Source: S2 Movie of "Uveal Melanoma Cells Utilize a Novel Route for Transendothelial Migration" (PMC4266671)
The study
The authors add human uveal melanoma cells to monolayers of primary human dermal microvascular endothelial cells (HDMVECs), grown on soft fibronectin-coated polyacrylamide hydrogels, and film the live cells to study how tumour cells deal with the endothelial barrier that separates blood from tissue.

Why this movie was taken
It is a two-colour view of untreated cells, made to follow the actin of a melanoma cell and the surrounding endothelial cells at the same time. The melanoma cells (line OCM-1A) express tdTomato-F-tractin, which labels actin filaments; the endothelial cells express GFP. There are three panels of the same field: left, OCM-1A F-tractin in grey; middle, HDMVEC GFP in grey; right, merge with melanoma in red and endothelium in green. Frames are 12 s apart; the 500 frames would cover about 100 min if none were left out. No clock is printed. Scale bar 20 µm.

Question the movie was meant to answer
How do the shape, position and actin of a melanoma cell change over time on an endothelial monolayer, and what do the neighbouring endothelial cells do?

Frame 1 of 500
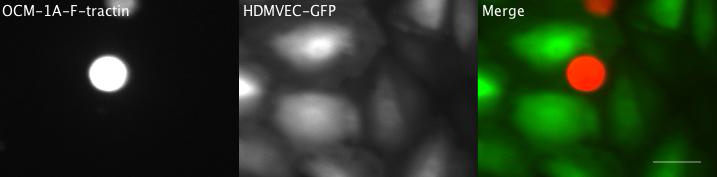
A uveal melanoma cell has landed on an endothelial monolayer, the layer that a blood-borne tumour cell must get past to reach tissue. Primary dermal microvascular endothelial cells form this sheet on a soft, fibronectin-coated gel; in such monolayers, cadherin-based junctions tied to cortical actin hold neighbours together, and integrins anchor the cells to the matrix below. A tumour cell that breaches the layer typically has to adhere, push actin-driven protrusions between cells and spread on the fibronectin underneath, while the endothelium yields or resists. Filming F-tractin in the melanoma cell alongside endothelial GFP tests how each partner behaves.

At the start the melanoma cell is a smooth sphere about 16 µm across, with no visible protrusions, as expected of a suspended or barely attached cell whose contractile cortex and membrane tension keep it round. F-tractin saturates the image, so cortical and cytoplasmic actin cannot be told apart. The cell sits where several endothelial cells meet, probably near a junction, though GFP fills cytoplasm and does not mark junctions. The endothelial cells are spread and closely packed, differing in GFP probably through expression level and thickness; dim areas are therefore not necessarily gaps. A second melanoma cell lies at the field's edge.

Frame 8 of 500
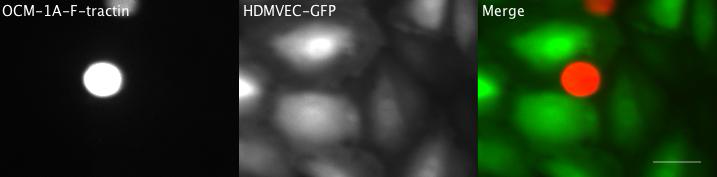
The melanoma cell is still only loosely held by the endothelium. It shifts about 3 µm in roughly 84 s, toward the boundary region between two bright endothelial cells, while those cells and the second melanoma cell stay in place, so the stage has not simply drifted. The movement is uneven: a small step, a near-pause with slight backtracking, then another step at the end.

The cell stays almost round and shows no lamellipodium or distinct bleb. About 2 µm/min without a visible leading edge is fast for adhesive crawling, so the cell is probably rocking or rolling on a few weak attachments, perhaps nudged by fluid. Small protrusions on its underside could also pull it, but they would be hidden beneath the saturated F-tractin signal. The outline becomes slightly less circular by the end, too little to call spreading.

The endothelial cells keep their shapes and show no retraction or opening, so nothing yet indicates a response to the tumour cell.

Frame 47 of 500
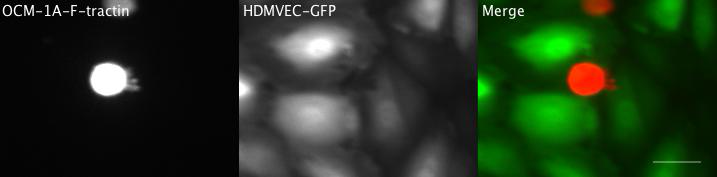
The melanoma cell has polarised and begun probing, and the endothelium beneath it is starting to open. Its body first elongates and bulges toward a dim neighbouring endothelial cell. Short F-tractin-positive projections emerge there by about 2.5 min into the interval. They become two, then about three fingers, partly shorten, and reach about 5 µm by the end, suggesting repeated assembly and withdrawal.

The body shifts about 2 µm in the same direction, then nearly stops while the fingers lengthen. Protrusions on the advancing side are unlikely to be retraction fibres, and their narrow shape fits actin-driven fingers, probably formed where contact concentrates Rac/Cdc42-type signalling. The rest of the cortex stays round, so the cell has not spread.

A small GFP-poor spot appears under the melanoma body within about 1–2.5 min, with or just before the first fingers, and grows to roughly 8 µm across, reaching the finger side. GFP in a distant dim cell stays steady, so this is a local change. It may be a widening junctional gap or a thinned endothelial edge; hidden protrusions on the underside could cause either. Breast cancer cells on endothelium likewise begin with a small hole in the junction directly below them (PMC4183660).

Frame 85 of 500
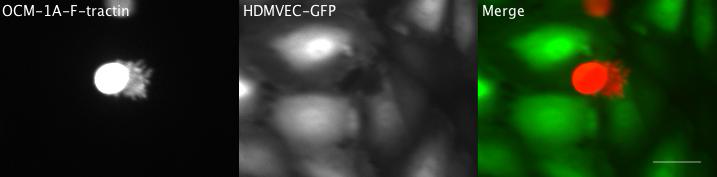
The melanoma cell has moved from probing to spreading, and probably to inserting itself into the opening below it. Over about 7.6 min its separate fingers branch and fill in to form a fan about 9 µm long and 15 µm wide, still fringed with short spikes. F-tractin concentrates in patches near the fan's front midway through, then evens out as the fan widens, suggesting bursts of actin assembly, probably Arp2/3-branched networks between bundled fingers. The body stays round and advances only about 1–2 µm, so most of its cortex has not yet joined the spreading.

The GFP-poor spot already present under the body nearly doubles in area, to an equivalent width of about 11 µm. Its front sends finger-shaped notches ahead within about 1–2.5 min, then becomes a patch that underlies part of the body and the base of the fan. GFP rises along the near flank of the dim lower neighbour as the patch advances. This match suggests that protrusions push endothelial cytoplasm aside, wedging between cells or beneath an edge; active endothelial retraction could contribute. Without a junction marker or depth view, a true opening and a thinned cell cannot be separated.

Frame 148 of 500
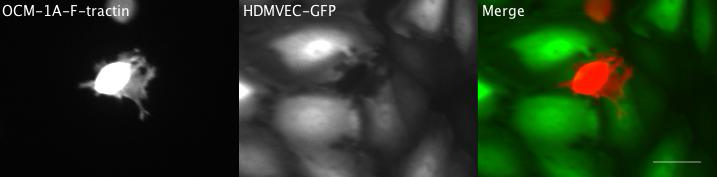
The melanoma cell has gone from one-sided probing to gripping its surroundings in several directions, and its body is now being drawn out of round. After about 4 min, new F-tractin-rich projections appear on its flanks and later at the former rear, where a spike reaches roughly 6 µm. One flank projection shrinks back while its neighbour thins and lengthens to about 12 µm, so only some extensions persist, probably those that find adhesive contacts. The body becomes oval and angular but barely advances, as expected if anchored protrusions pull against one another; cortical softening could contribute. A bright F-tractin patch beside the body moves and fades, suggesting a transient burst of actin assembly or folding membrane.

The dark GFP area enlarges toward the bright endothelial cell above, whose margin gains finger-like notches near the melanoma protrusions. This strengthens the case for local displacement of endothelium. The long flank projection leaves no clear imprint, so it may lie over its dim neighbour. Most of the melanoma cell remains in its thick body, so transmigration is incomplete.

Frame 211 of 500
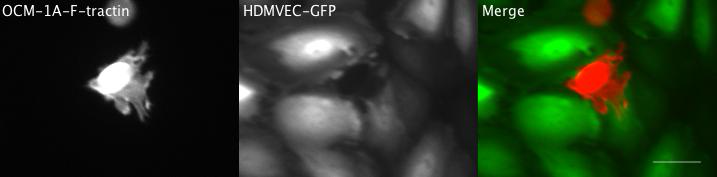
The melanoma cell is consolidating its hold on one side while still testing the others. The earlier rear spike is gone by about 2 min. A new rear protrusion appears by 6 min, broadens into a lobed, ruffle-like tip about 8 µm out, then tapers and shortens to a pointed corner by the end. A neighbouring flank lobe also grows, shrinks and regrows. Such cycling suggests actin assembly outpacing adhesion, so unanchored extensions are pulled back.

The fan persists but divides: its long flank projection thickens and joins the sheet, while a cleft deepens on the opposite side. The arm facing the dim endothelium lengthens until about 6–8 min and then shortens, whereas the upper flap narrows into an arm that extends late. Concave edges between pointed arms suggest tension between adhesion sites, probably from actomyosin contraction. The oval body hardly moves, so transmigration remains incomplete.

In the endothelium, the irregular notches merge into a more uniform, better-defined dark patch, which lies beneath the thick body as well as the fan's base and widens only slightly, to about 14–15 µm. The body therefore probably sits over or partly within the opening, while the neighbouring cells hold their positions, so disruption stays local.

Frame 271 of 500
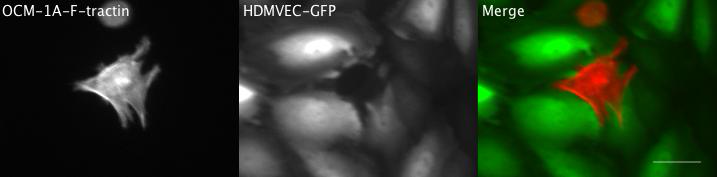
The melanoma cell is now flattening into the endothelial layer, the clearest step yet toward intercalation. Its thick body barely changes for about 2 min, then loses most of its saturated F-tractin signal between about 2 and 7 min and thins more gradually afterwards. The round second melanoma cell dims only about 5% meanwhile, so thinning and redistribution of the cell, rather than bleaching, best explain the drop. A small bright centre remains, perhaps the thickest region or an actin cluster.

The rear protrusion re-extends from about 2.5 min and tapers, and the upper arm also lengthens, so the cell spans about 40 µm between its farthest tips. F-tractin concentrates along the concave edge running from the rear to the lower arms, as expected of a contractile actin bundle strung between adhesions.

The endothelial GFP void becomes rounder, about 15 µm across, and a dark slit deepens between two lower cells, matching a melanoma arm. The tumour cell probably occupies a real opening there, held by surrounding cells that barely move. Its other arms reach beyond the void, over or under neighbours.

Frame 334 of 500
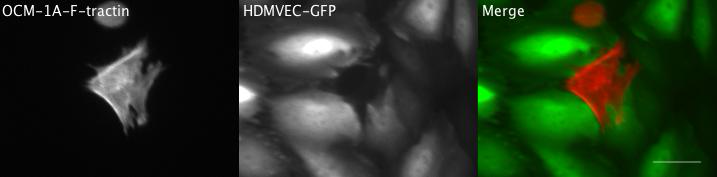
The melanoma cell is settling into a flat, tensioned shape, with actin cables strung between its corners. The bright F-tractin centre breaks into small patches and fades over the first 6–8 min, as expected if the last thick part of the body is thinning. Meanwhile the upper edge, at first uneven and ruffled, straightens into an F-tractin-rich bundle about 23 µm long, matching the cable already present on the opposite concave edge. Such peripheral bundles typically contain myosin II and pull between adhesions, though neither is labelled here.

The cell still tests its margin. The rear corner withdraws by about 4 min, pushes out a blunt lobe by 6 min, then shortens to a point by the end, with a thin side spike beside it. Between the arms, lobes partly fill the clefts, suggesting continued branched-actin assembly.

The endothelial void stays about 15–16 µm across beneath the cell's centre, and its neighbours do not close it. Only parts of the slit between the two lower endothelial cells, along a melanoma arm, widen a little. Displacement has therefore nearly plateaued while the tumour cell reorganises its actin.

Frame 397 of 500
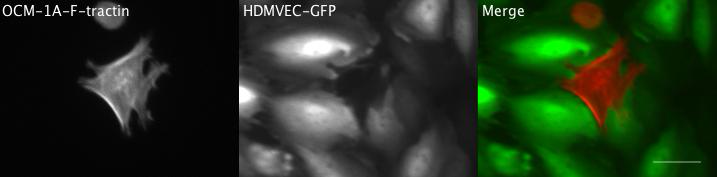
The melanoma cell holds its flattened, tensioned shape while still remodelling its corners, so adhesion and retraction now appear nearly balanced. Within about 2–4 min its rear corner re-extends as a blunt lobe, then tapers. The thin spike beside it grows into a knobbed second prong from about 5 min, leaving a forked corner that straddles a bright endothelial tip. The lower concave F-tractin bundle strengthens relative to the cell's centre, while the upper one dims only in step with the centre and with the second melanoma cell, so bleaching could explain that fading. The likeliest reading is rising tension or bundling on the lower edge. Opposite, clefts between the arms open and partly close as the arms branch and bridge.

The bright upper endothelial cell develops a curled margin, and the void turns from round to angular without closing. A lower neighbour's pointed corner recedes about 2 µm and blunts, widening the slit beside the melanoma arm, so local displacement continues there.

Farther away, an endothelial cell at the field's edge forms rounded, bleb-like bodies from about 1 min and from about 4 min pulls away from its neighbours, leaving a dark gap. Stress, early death or mitotic rounding could explain this; no contact links it to the melanoma cell.

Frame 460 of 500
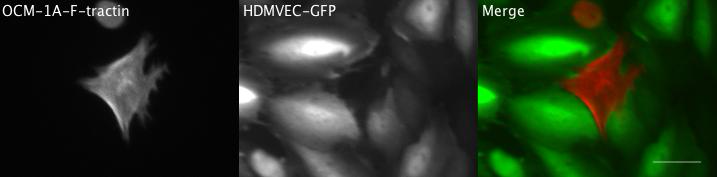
The melanoma cell stays wedged in the endothelial layer and keeps its tensioned shape, with actin turnover now confined to its margins. Over about 12.6 min its centre hardly moves and the lower concave F-tractin bundle persists, consistent with steady pull between lasting adhesions. The forked rear corner does not last: its second prong shortens, swells into a lobe by about 6 min, then withdraws to a faint stub. On the opposite side, the bridge between two arms is lost within about 2 min, leaving an open cleft. The lower of the side arms shortens into an edge fringed with short spikes, probably branched actin spreading between bundled fingers.

The endothelium remodels without closing the opening. The bright upper cell's curled margin smooths into a hook; below it, a thin GFP-positive strand separates from the margin and shifts about 1.5 µm over the void, probably a retraction fibre or a thin remaining edge. The lower neighbour's pointed corner disappears and the slit beside the melanoma arm widens slightly.

The distant blebbing endothelial cell keeps shrinking and brightening, loses most of its satellite bodies and becomes a compact oval ringed by a widening gap. This detachment fits rounding or early death, and smooth contours alone do not settle which.

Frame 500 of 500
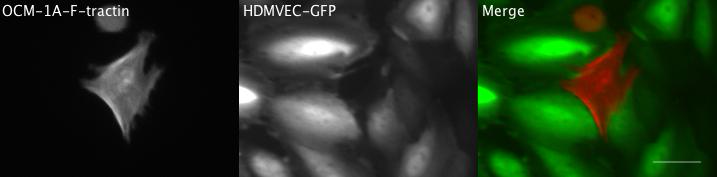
The melanoma cell ends the movie wedged into the endothelial layer and under tension, with its centre nearly stationary over these last 8 min while its margins keep turning over. The arm facing the dim endothelium loses most of its side spikes and becomes a smoother, pointed arm, whereas the upper arm's tip broadens and forks in the last 2–3 min. At the rear corner, the faint side spike becomes clearer and remains at the end. Branched actin probably grows at one site while unanchored spikes are withdrawn at another. F-tractin sharpens again along the upper edge midway through, and the lower concave bundle persists, consistent with contractile cables between adhesions.

The neighbouring endothelial cells largely hold their shapes and the void stays open. The GFP strand below the bright upper cell shortens and the dark band between it and that cell's margin deepens, so the endothelium still yields slightly rather than resealing. The distant rounded cell stays compact, with a gap around it. The movie therefore supports stable intercalation with local endothelial displacement, but without a depth view it cannot show whether the tumour cell has passed completely beneath the monolayer.

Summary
An endothelial monolayer normally resists passage through its cell-cell junctions, while a tumour cell uses actin polymerisation, adhesion and contraction to wedge into it. Here, the melanoma cell stays round and shifts slightly for the first minutes. From about 4 min it extends F-tractin-rich fingers on one side, as a small GFP-poor spot opens in the endothelium beneath its body. By 17 min the fingers fill into a spiky fan and the spot nearly doubles in area over about 8 min. From about 20 to 42 min, protrusions grow and retract around the cell, and some persist as arms, probably where adhesion holds. Its thick body flattens mainly between 43 and 50 min and thins further by about 67 min. F-tractin bundles then line the concave edges between corners, probably contractile cables. The endothelial void reaches about 15–16 µm by 54 min and stays open, while a slit along one melanoma arm keeps widening. From 67 to 100 min the centre is nearly stationary while the margins turn over. Over the whole movie, adjacent endothelial cells become more tapered, although sharper focus may exaggerate this.

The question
The movie answers this partly. Shape and actin are clear: a sphere (frame 1) makes fingers (47) and a fan (85), becomes multipolar (148–211), flattens (271) and ends as a tensioned polygon with edge bundles (334–500). The cell moves only a few micrometres laterally. Actin inside the thick body is hidden by saturation until about frame 271. Endothelium is displaced first under the body (from about frames 12–20), then under the fan (47–271); later the neighbours remodel their edges and yield slightly along the slit without closing the void (334–500). Whether they are pushed or actively retract is unresolved. In the study's confocal side view of another OCM-1A cell (S3 Movie), a thin skirt spreads at the base while the body stays tall and then sinks, which fits this sequence. One cell here, with no depth view or junction marker, supports intercalation but cannot prove complete transmigration.

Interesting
1. The second melanoma cell stays round throughout, drifting only about 5 µm, while the first spreads. Landing site, cell state or viability may decide who invades. The contrast is clear, but its cause is unknown, and the cell lies partly outside the field. Track many cells with junction and viability markers.

2. The GFP void starts beneath the round body, at about the time the fingers appear, and plateaus near 15–16 µm, about the rounded cell's diameter, while the final cell spans roughly 44 µm. The arms may extend over or under endothelium beyond a limited opening. I am moderately confident of the mismatch but not of the layering. Confocal z-stacks with labelled VE-cadherin and fibronectin would test it. A distant endothelial cell also rounds up and leaves a gap with no visible melanoma contact, so not every opening here need be made by a tumour cell.

3. The lower concave F-tractin bundle brightens relative to the cell's centre while the upper one changes little, suggesting uneven tension or adhesion around the cell. General dimming, also seen in the second cell, makes absolute brightness unreliable. I am fairly sure of the difference, but contractility is inferred. Myosin and paxillin imaging, traction-force measurement on the soft gel, and laser cutting of each bundle would test it; myosin inhibition would show whether tension also keeps the void open.

